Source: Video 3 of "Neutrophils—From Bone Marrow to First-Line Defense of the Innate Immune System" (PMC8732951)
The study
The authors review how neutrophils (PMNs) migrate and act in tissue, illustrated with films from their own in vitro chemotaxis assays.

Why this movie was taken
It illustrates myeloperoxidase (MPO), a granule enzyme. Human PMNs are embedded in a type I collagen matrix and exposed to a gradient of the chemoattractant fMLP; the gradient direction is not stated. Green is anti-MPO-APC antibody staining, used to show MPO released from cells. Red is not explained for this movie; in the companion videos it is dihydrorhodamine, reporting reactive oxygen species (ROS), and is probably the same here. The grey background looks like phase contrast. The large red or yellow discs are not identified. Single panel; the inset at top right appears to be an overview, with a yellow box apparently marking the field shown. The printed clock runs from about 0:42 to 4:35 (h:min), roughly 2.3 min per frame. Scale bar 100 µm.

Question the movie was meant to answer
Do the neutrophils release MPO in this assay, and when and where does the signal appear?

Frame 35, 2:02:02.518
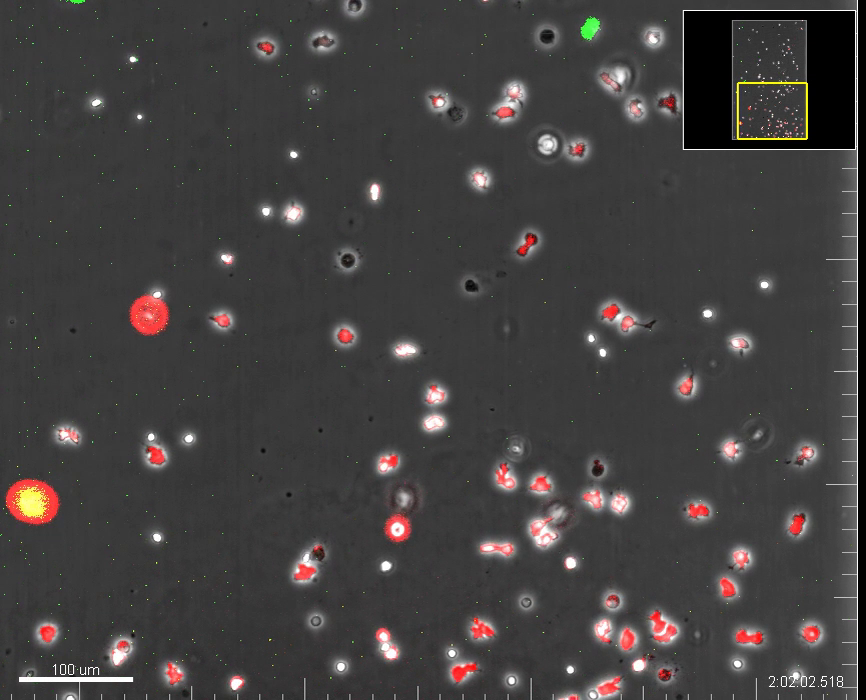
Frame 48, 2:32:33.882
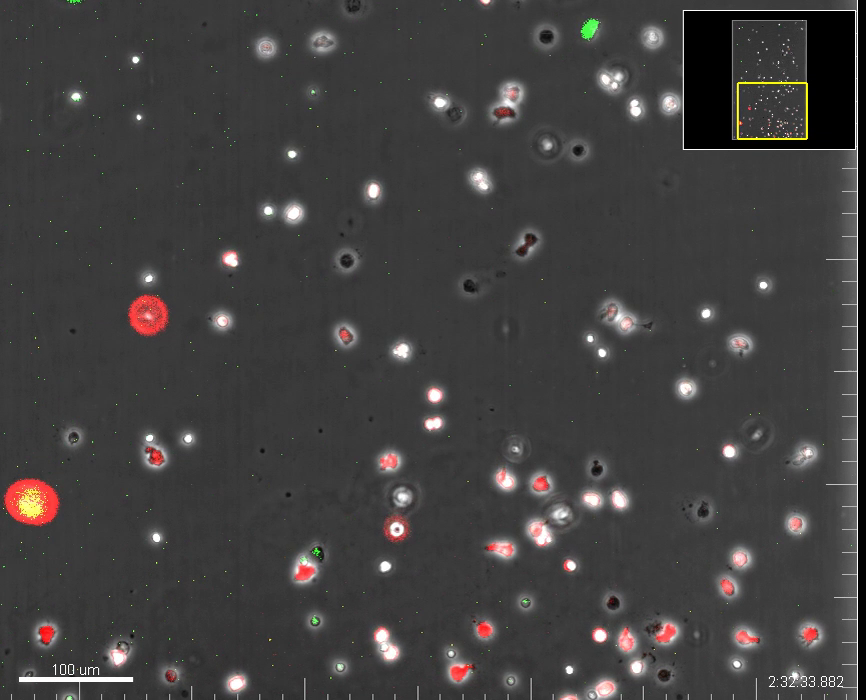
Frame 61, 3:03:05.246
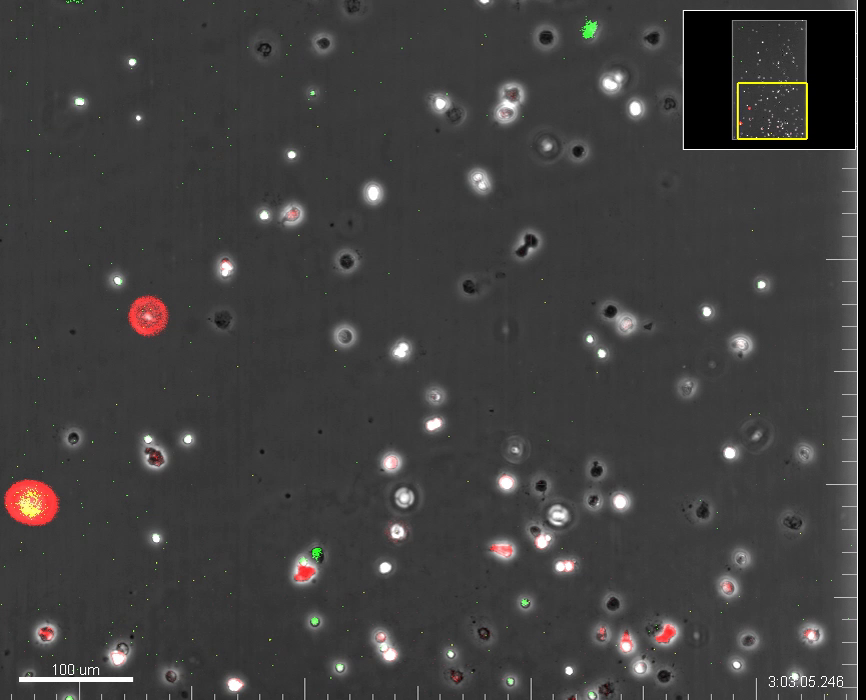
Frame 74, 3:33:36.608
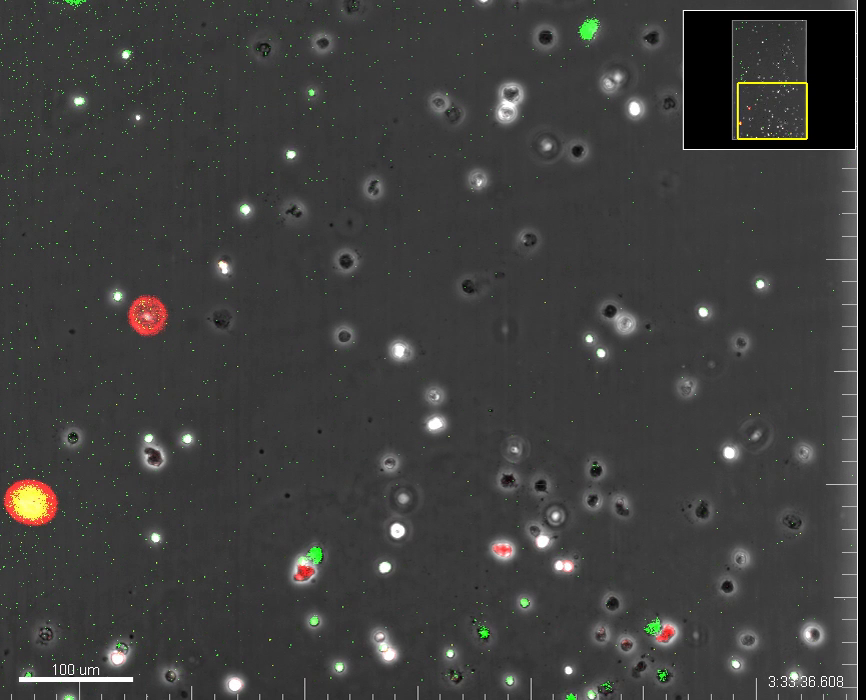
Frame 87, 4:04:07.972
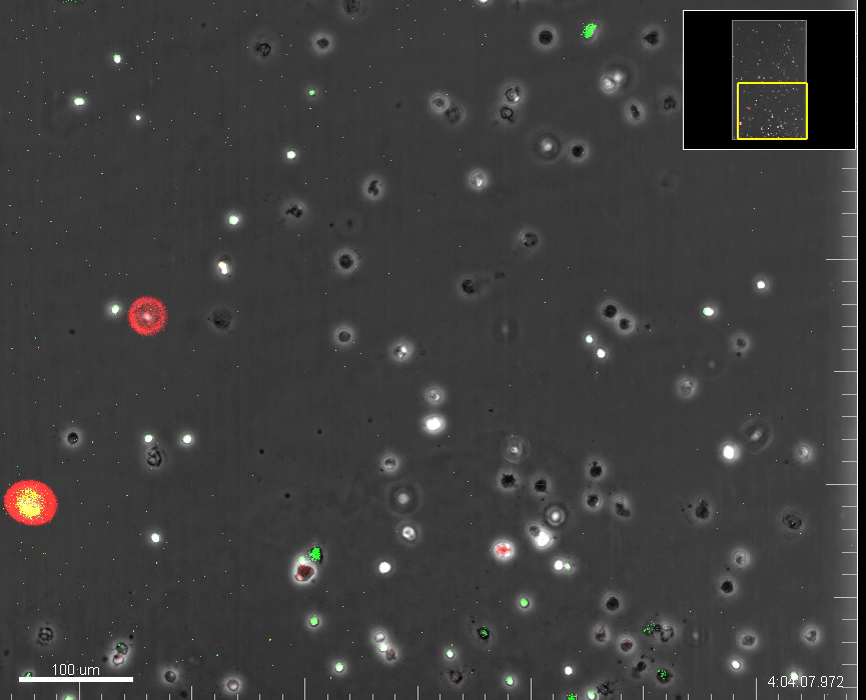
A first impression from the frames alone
Brief surge of oxidised-probe signal just before a neutrophil turns dark. Seen: the lower-edge cell is round and only weakly probe-positive at 2:20-2:27, strongly and uniformly positive at 2:32, then dark with a faint residue at 2:34. The cluster cell is compact and strongly positive near 2:39, pale by 2:46 and dark by 2:53. The notes record similar brief surges elsewhere. Inference: this could be optical unmasking as phase brightness falls, a last oxidant burst, or redistribution of the dye. Established: rhodamine 123, the oxidised product, accumulates in energised mitochondria, where it can self-quench, and it brightens when depolarisation releases it. If the probe is dihydrorhodamine, the surge could mark mitochondrial collapse minutes before rupture.

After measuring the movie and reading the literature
Apparent last dye flash: probably an overlay effect
Two of 43 dying neutrophils seem to flash fully red just before they turn dark, most likely because dye already present becomes visible when the cell's bright phase-contrast glare vanishes, although the movie's clipped colours cannot exclude a small real rise.

Neutrophils dying in this gel follow a set order. They stop moving, round up, become brilliantly refractile, then abruptly turn dark. The first reader saw some turn red for one frame just before that and suggested mitochondrial collapse; optical unmasking was among the listed alternatives. The raw red channel, which would decide between them, is not available.

The flash is seen in two of the three named cells: the lower-edge cell at 2:32 and another at 3:50. The cluster cell does not flash: it is continuously red, pales as it rounds, then goes dark. Among 43 stationary deaths, chosen by eye, visible red rose at the darkening step in five; two were full-body flashes, one partial and two patches.

The movie adds red to grey and clips at 255. Where bright material crosses a static red disc, additive clipping predicts the observed red to within about one level and screen blending does not. A white cell thus cannot show red. In the lower-edge cell, total visible red was 56.8k before rounding, about 12k while the cell was white, and 33.1k in the flash, as expected if dye is covered and then uncovered. The earlier total comes from a larger red area, since intensity was near the ceiling both times.

Only the rims of the rounded cells escape clipping, and there the three flashing cells disagree. One shows no rise, one is undecided, and the lower-edge cell fits as low as half its later red if its geometry is fixed. A 5-10% outward spread of dye would remove most of that gap, with a worse fit. A real local rise in that cell is therefore not excluded.

Video 5, sampled about every 27-40 s, helps. None of its four cells shows a large final surge. In three, red falls for minutes, then abruptly, followed by DNA stain; the fourth fluctuates. Two show a 3-4% rise as phase contrast falls, one acquisition before most of their red is lost. A surge shorter than the interval could be missed. Video 2 showed no full-body flash in the 36 candidates displayed. Figure 7 gives the same order and a rupture under 15 s. Three fills in 35 red-positive deaths imply a state lasting about 12 s, from a tiny count.

Mitochondrial potential was not measured anywhere here. Rounding before rupture is known. For these few cells the flash is best read as existing dye uncovered at membrane rupture, at about 75%.

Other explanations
1. Outward spread or redistribution of dye at rupture as a material contributor (about 12%). For: tolerated by A's rim fit with 5-10% expansion. Against: that fit is worse; not resolvable at 141 s.
2. Rhodamine 123 dequenching on mitochondrial collapse (about 6%). For: A's rim fit at fixed geometry allows up to twofold; A's fill is uniform; small rises of 3-4% in two Video 5 cells. Against: no large rise in 4 of 4 Video 5 cells; none in cell B; event 39's rim shows none. Untested: no mitochondrial dye or FCCP control exists.
3. Last oxidant burst (about 3%). Against: red declines for minutes beforehand in LB, T and R of Video 5 (T 86.6 to 70.2 over about 8 min, then 48.7). Rup fluctuates upward about 5% about 3 min before loss, which does not fit a pure decline.
4. Frame splice, global gain change or other (about 4%). By eye, A, event 39 and C flash in different frames while neighbours do not change; not measured separately.

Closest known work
Nearest: PMC6138659 (opened): neutrophils round up during chromatin expansion, then the plasma membrane ruptures and the NET is released. Same order as whitening then collapse here; differs in having no DHR or overlay question in the passages read. PMC8589351 (opened): same group and assay, 1 uM DHR, anti-MPO-APC, phase contrast, Imaris; no surge in the passages read. PMC3950152 (opened): mitochondrial Rh123 goes from bright punctate to dimmer diffuse on depolarisation, in liver, so dimmer, not brighter. PMC8745654 (opened): no match for quenching. PMC5423591 (opened): live NETosis imaging with membrane breakage; no DHR time course in the passages read. PMC5368967 (title and opening only): UV falsely oxidises DHR, a different artefact. Left as new: only the caution that this movie's overlay can create a one-frame red flash.

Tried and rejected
A screen-blend model first reproduced cell A with constant dye (scale 0.95-1.1 at f43-47) but the static-disc test showed the overlay is additive, so that support was dropped. The additive fit then gave A about 0.5-0.65 and C 0.45-0.85, against pure unmasking; it was re-run with shift and size free and remains open for A. A claim that A was 'nearly twice as red' before rounding was narrowed to total visible red, because both states are near the ceiling and the cell was larger. Automatic events before about f37 are dominated by moving cells and were not used. Video 5 cell Rup fluctuates, touches a moving neighbour and is partly saturated; it is reported but given little weight. Searches for DHR dequenching in dying neutrophils showed no match.

